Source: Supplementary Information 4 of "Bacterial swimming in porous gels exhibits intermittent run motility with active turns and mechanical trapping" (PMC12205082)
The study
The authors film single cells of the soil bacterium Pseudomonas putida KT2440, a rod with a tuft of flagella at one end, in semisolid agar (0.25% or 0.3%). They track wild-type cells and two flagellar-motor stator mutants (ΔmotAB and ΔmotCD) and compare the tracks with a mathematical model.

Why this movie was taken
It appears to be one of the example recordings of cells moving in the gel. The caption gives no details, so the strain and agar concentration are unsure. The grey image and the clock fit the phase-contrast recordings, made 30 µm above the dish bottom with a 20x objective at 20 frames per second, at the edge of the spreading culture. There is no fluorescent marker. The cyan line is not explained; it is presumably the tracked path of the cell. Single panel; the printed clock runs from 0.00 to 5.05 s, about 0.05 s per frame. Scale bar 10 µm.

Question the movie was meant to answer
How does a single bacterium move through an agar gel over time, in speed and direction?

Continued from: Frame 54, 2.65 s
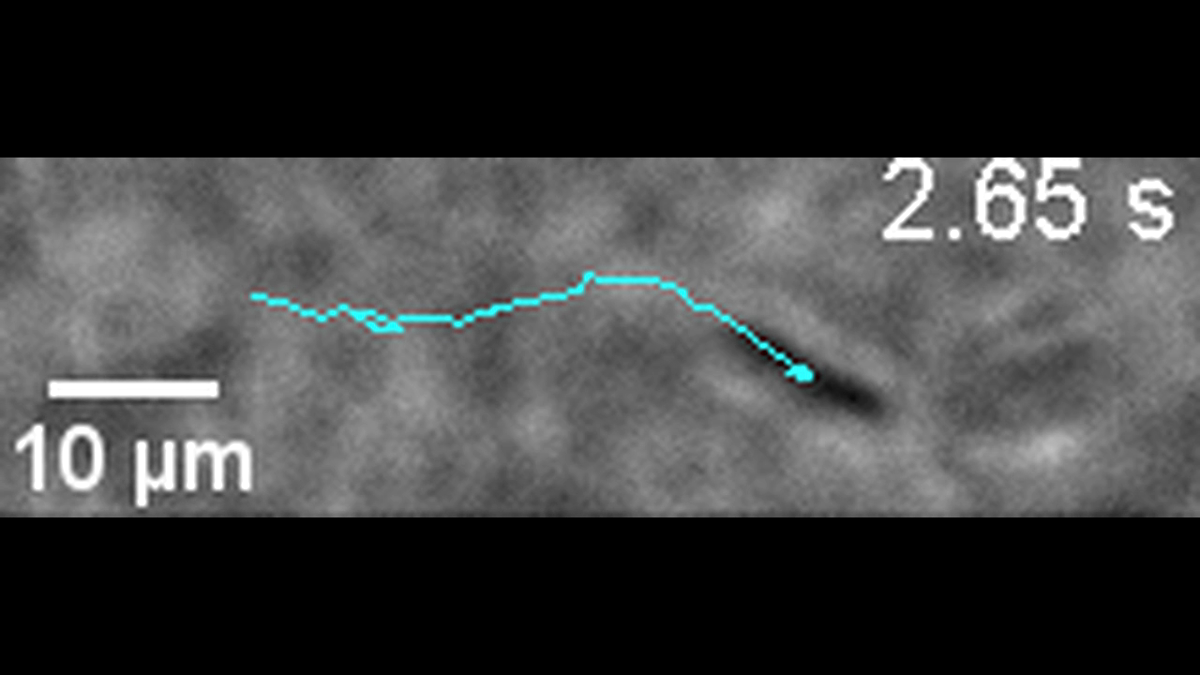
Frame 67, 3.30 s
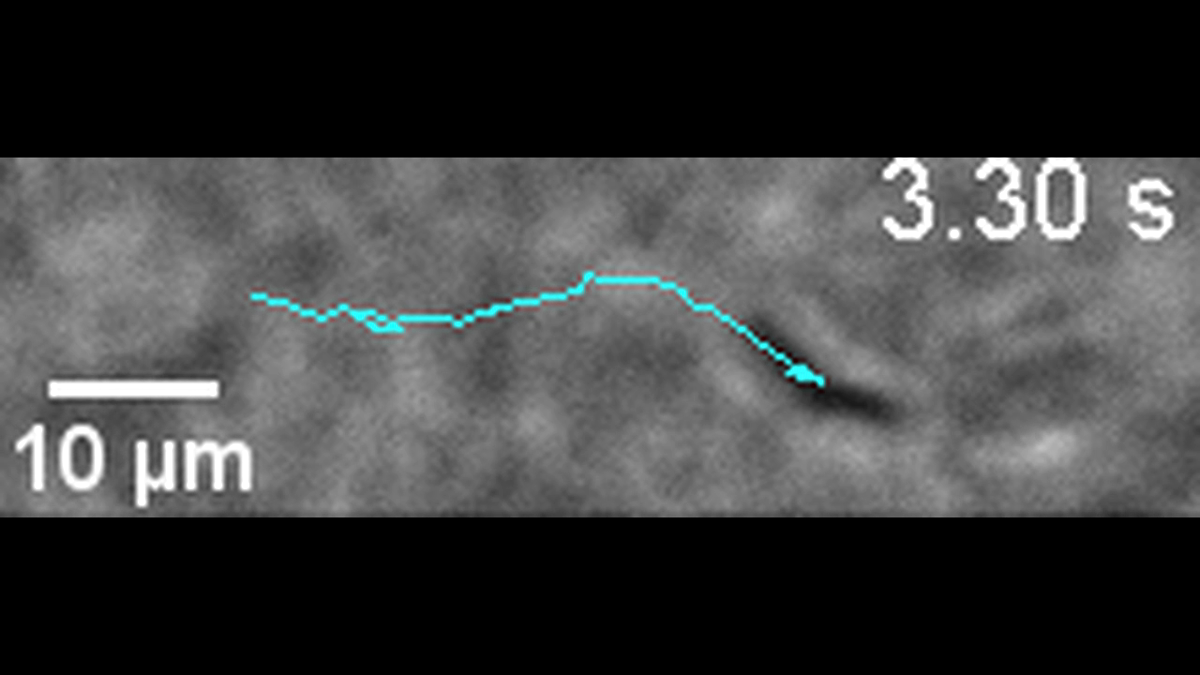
The cell stays trapped, still flexing against the mesh, and only begins to creep forward at the end. Its centre and leading pole gain only about 1 µm in 0.65 s, under 2 µm/s on average and more than ten times slower than its free runs. Most of that gain comes after 3.00 s, with no retreat.

By 2.75 s the rear half has swung about 20° shallower than the front, so the earlier idea of a rear held in a narrow passage now looks too strong; the agar may grip the cell nearer its middle or front. The rod is nearly straight from 2.95 to 3.05 s. It then bends the other way, with the rear swinging about 15° steeper while the front turns about 10 to 15° shallower as the pole creeps ahead. Here the rear turns at least as early and as far as the front, unlike in earlier turns. Continued thrust from behind may be working the front into a side opening, or the bent body may simply be rolling in place. So small an advance could also include thermal motion or focal tilt, and it is not yet an escape.

The distant fringes barely change, so the probable second cell also makes no visible progress.

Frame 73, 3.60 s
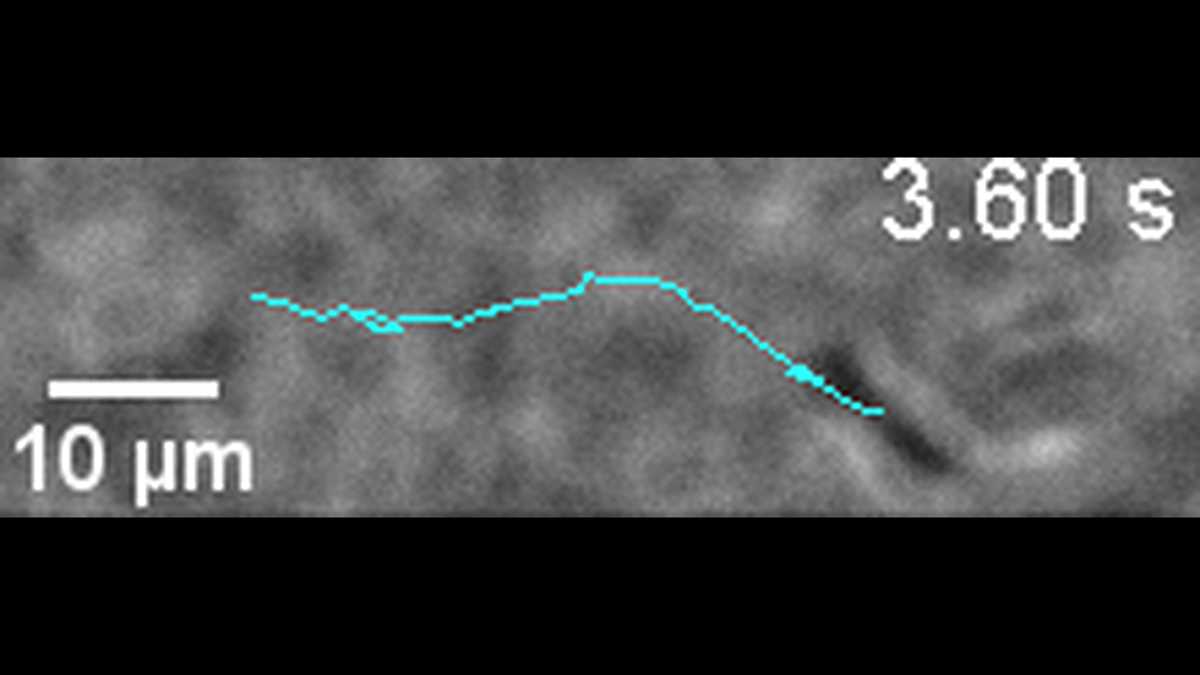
The cell escapes its longest trap, after about 1.3 s, without a visible retreat. It stays almost still until 3.40 s; by 3.45 s the leading half has swung back steeper, into line with the rear. Its centre then advances about 1.5 to 2 µm per frame, roughly 30 to 35 µm/s, close to its earlier free-run speed. That rapid recovery suggests the motors kept working and the agar was limiting progress. My earlier idea that the shallower turn was leading into a side opening now looks wrong, because the exit lies along the steeper heading.

The run is brief. At 3.60 s the leading pole gains under 0.5 µm, while the rear catches up, swings steeply off the track, and the body bends again. The front has probably caught on agar while thrust drives the rear sideways. This mild buckling fits a pushing bundle, but rear contact with agar or tilt out of focus could also contribute.

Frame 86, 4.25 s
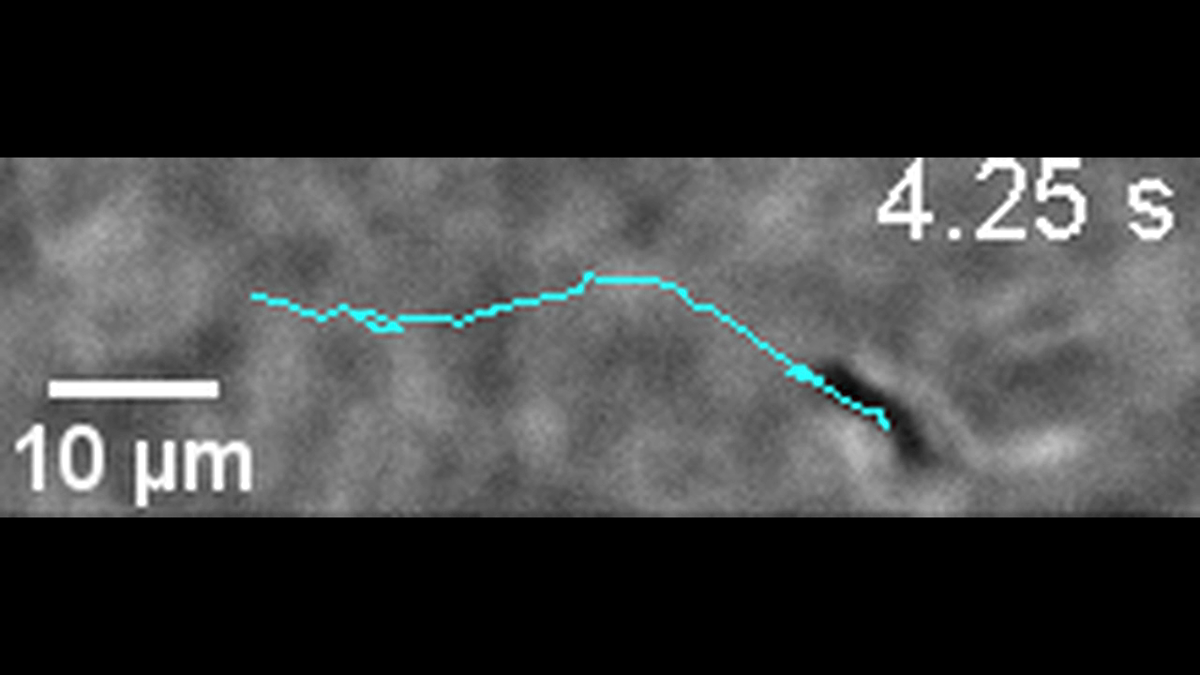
The cell is trapped again, bending on the spot instead of advancing. Its centre shifts only about 1 µm in 0.65 s, nearly all of it by 3.80 s. The rod is almost straight at 3.65 s and already sharply bent the opposite way by 3.75 s, with the rear half shallow and the leading half steep, an angle of about 60° between them. By 3.80 s the leading pole is about 1 µm behind its 3.60 s position, but the centre has not retreated, so folding of the body explains this better than motor reversal.

From 3.80 to 4.25 s the two halves behave differently. The leading half stays within a few degrees of one steep heading, while the rear half rocks by several degrees from frame to frame and drifts steeper, so the bend relaxes to about 35°. The front is therefore probably wedged in a steeper opening while the rear stays loose, and a whole body rolling freely is unlikely because the bend never flips. Continued motor drive could rock the rear this way, but without headway active motors remain an inference. Since the rear swung back so readily, the bend at 3.60 s is weak evidence for a pushing bundle.

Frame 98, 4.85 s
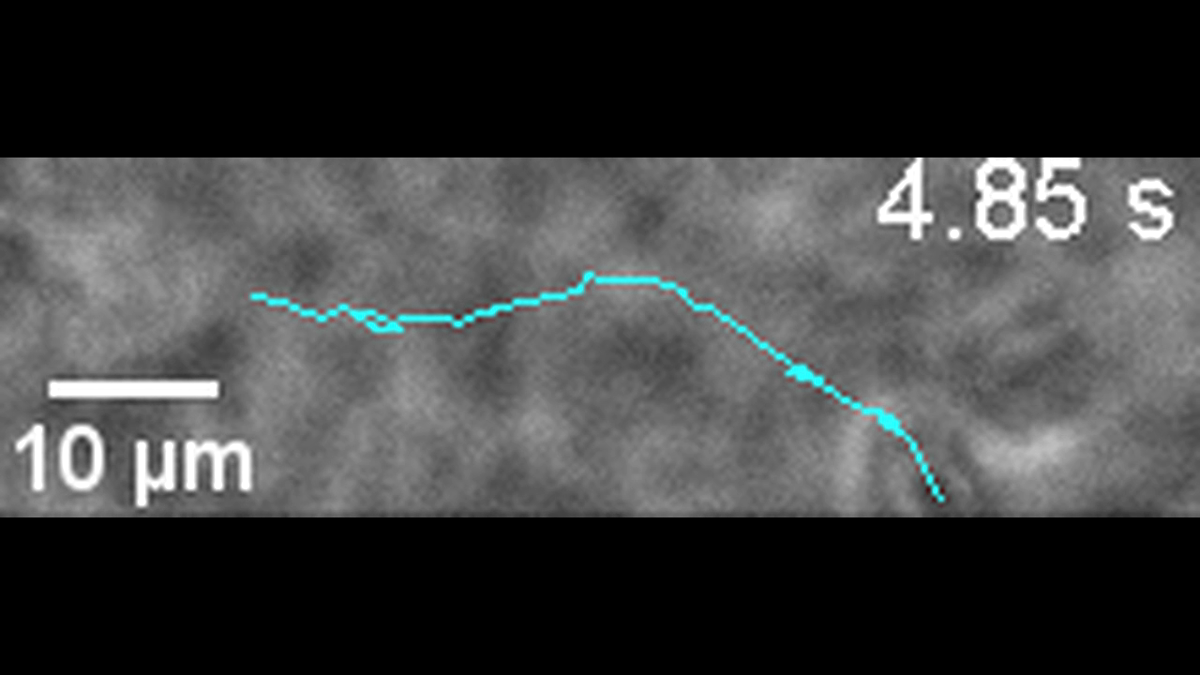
The cell works free of its trap after more than a second and escapes along a steeper path, again with no visible retreat. It nearly straightens by 4.35 s, then bends the opposite way by 4.45 s, with the rear steep and the front shallow. It straightens by 4.50 s, bends again by 4.55 s and is almost straight by 4.65 s, so the rear is flicking to and fro while the front also loses its fixed steep angle. The grip on the front has therefore loosened; flexing of loosely held halves, or a bent cell rolling, would both look like this.

From 4.65 s the cell advances roughly 1 µm per frame for three frames, near 15 to 20 µm/s, as the front turns steep again. Motor drive has thus survived the stall. The exit roughly matches the steep direction the front had held from 3.80 s, supporting an opening there.

Between 4.80 and 4.85 s the tracked centre jumps another 3 µm, but the rear half fades in the same frame. The body was already losing contrast from 4.70 s, so it is probably also tilting or moving out of focus. The tracker may be following only the part still dark, and this last step is not a reliable swimming speed.

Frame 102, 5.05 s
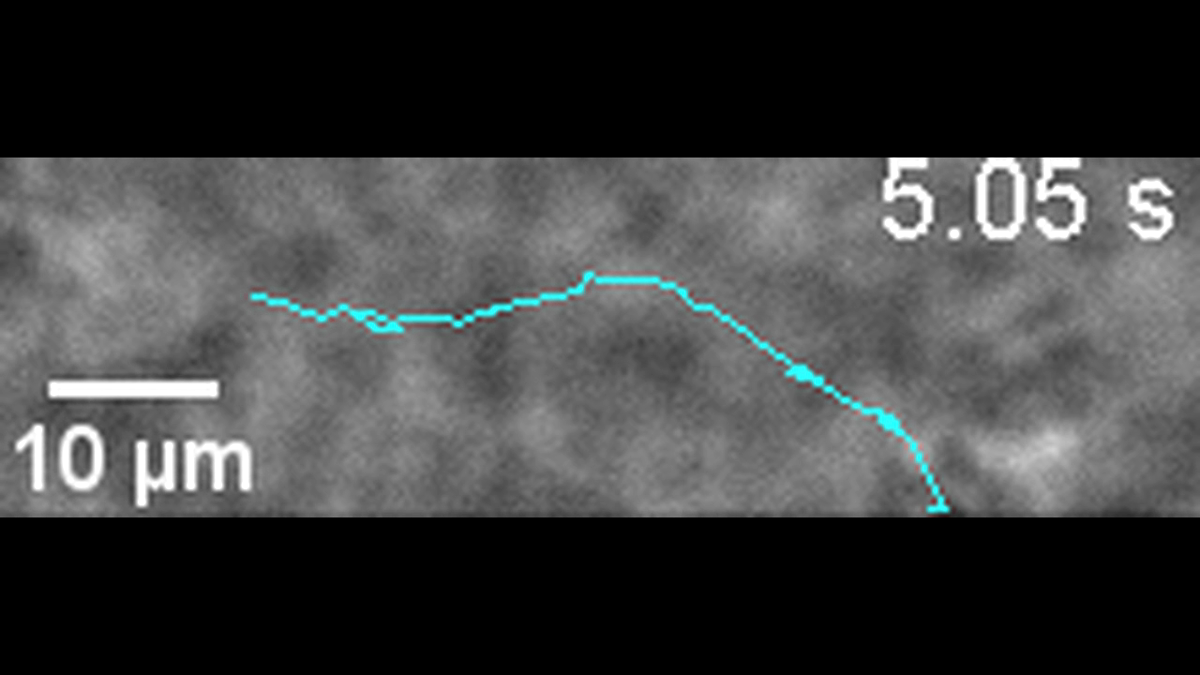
The cell appears to continue along its steep heading while passing out of view, so the last 0.2 s says little about its speed. A dark remnant shrinks against the edge of the recorded area at 4.90 s and is no longer distinct afterward. The track gains under 1 µm and ends in a small sideways hook, probably because the tracker followed only that remnant; this is neither a new stall nor a turn. Cropping by the edge alone would require the rear of the cell to leap more than 4 µm in one frame, so loss of focus probably contributes. Faint stripes alongside the path, and a brief bright spot just behind the remnant at 5.00 s, fit part of the cell lying defocused inside the recorded area, but the movie cannot show which way it went in depth.

Up to 4.80 s, while it could be followed reliably, the cell travelled about 41 µm net, near 8 to 9 µm/s, roughly a third of its typical free-run speed. Agar traps, rather than weak propulsion, probably account for most of that loss. The cell usually escaped by reorienting in place, with one clear retreat of about 2 µm and a slighter one near 2.2 s; strain and flagellar mode remain unresolved.

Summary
A single *P. putida* cell swims through agar by turning polar flagella with ion-driven motors; the mesh decides where that thrust becomes travel. The cell, about 10 µm long and flexible at mid-body, opened with a run near 25 µm/s and stalled by 0.25 s. From 0.70 to 0.85 s it backed up about 2 µm, from either brief motor reversal or elastic recoil, then moved on along a new heading. From 1.05 to 1.75 s it alternated short stalls with advances, including two single-frame bursts of about 60 to 80 µm/s, and its front usually turned before its rear. It ran again until 2.10 s, slid back about 1 µm, was trapped until about 3.40 s, ran briefly, and was trapped again from 3.60 to about 4.65 s, flexing throughout. It then left along a steeper path at about 20 µm/s, fading and reaching the edge of the recorded area by 4.90 s. A second, out-of-focus cell swam in at about 1.0 s and stopped by about 1.45 s; it stayed put to the end, swivelling slightly, so it too was probably trapped. Flagella and pores were never resolved, so agar contact is inferred.

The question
The movie answers partly. It shows clearly that this cell alternates runs of about 25 to 40 µm/s with stalls from about 0.1 to 1.3 s; the two long traps alone take about half the recording. It covered about 41 µm net by 4.80 s, near 8.5 µm/s. Headings are nearly straight within runs and change mostly at stalls: the track at 1.15 s holds the only clear fold-back, 1.75 s shows a turn, and knots at the two long traps are visible by 3.60 and 5.05 s. Most turns were modest and forward, though they add up to a large change in direction. Mean run speeds in 0.25% agar are 21 to 27 µm/s for the wild type and both stator mutants (PMC9765564), so speed does not reveal this cell's strain. One cell cannot give trap-time or turn-angle distributions, or separate the stators' roles. From 4.85 s the cell is partly out of view and unusable for speed.

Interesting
First, the cell bends at mid-body in both directions and straightens again, by up to about 60°. It may be a pre-division pair hinged at its septum, or a flexible long rod. I am confident of the bending, but not of its cause; some could be focal tilt. A membrane dye or FtsZ reporter, with short and long cells compared, would test whether a hinge helps cells turn in pores.

Second, the bursts at 1.50 and 1.65 s exceed its usual run speed, perhaps through release of strain stored in the cell or gel. Confidence is low: each lasts one frame, and uneven frame timing could mimic it. Filming at several hundred frames per second with beads in the agar would show any recoil.

Third, the cell escapes mostly by swinging in place, with little visible retreat. Other recordings from the same study show cells retracing 10 µm or more of their path, so long reversals do occur in this gel system; this cell shows that they are not always needed. In *P. aeruginosa* in soft agar, confined cells pause and reorient repeatedly while the flagellum swings between neighbouring pores (PMC13188907), and something similar could happen here. Continued thrust may suffice for many traps, but hidden motor switching is possible; confidence is moderate. Labelled flagella and a non-switching mutant would separate these.

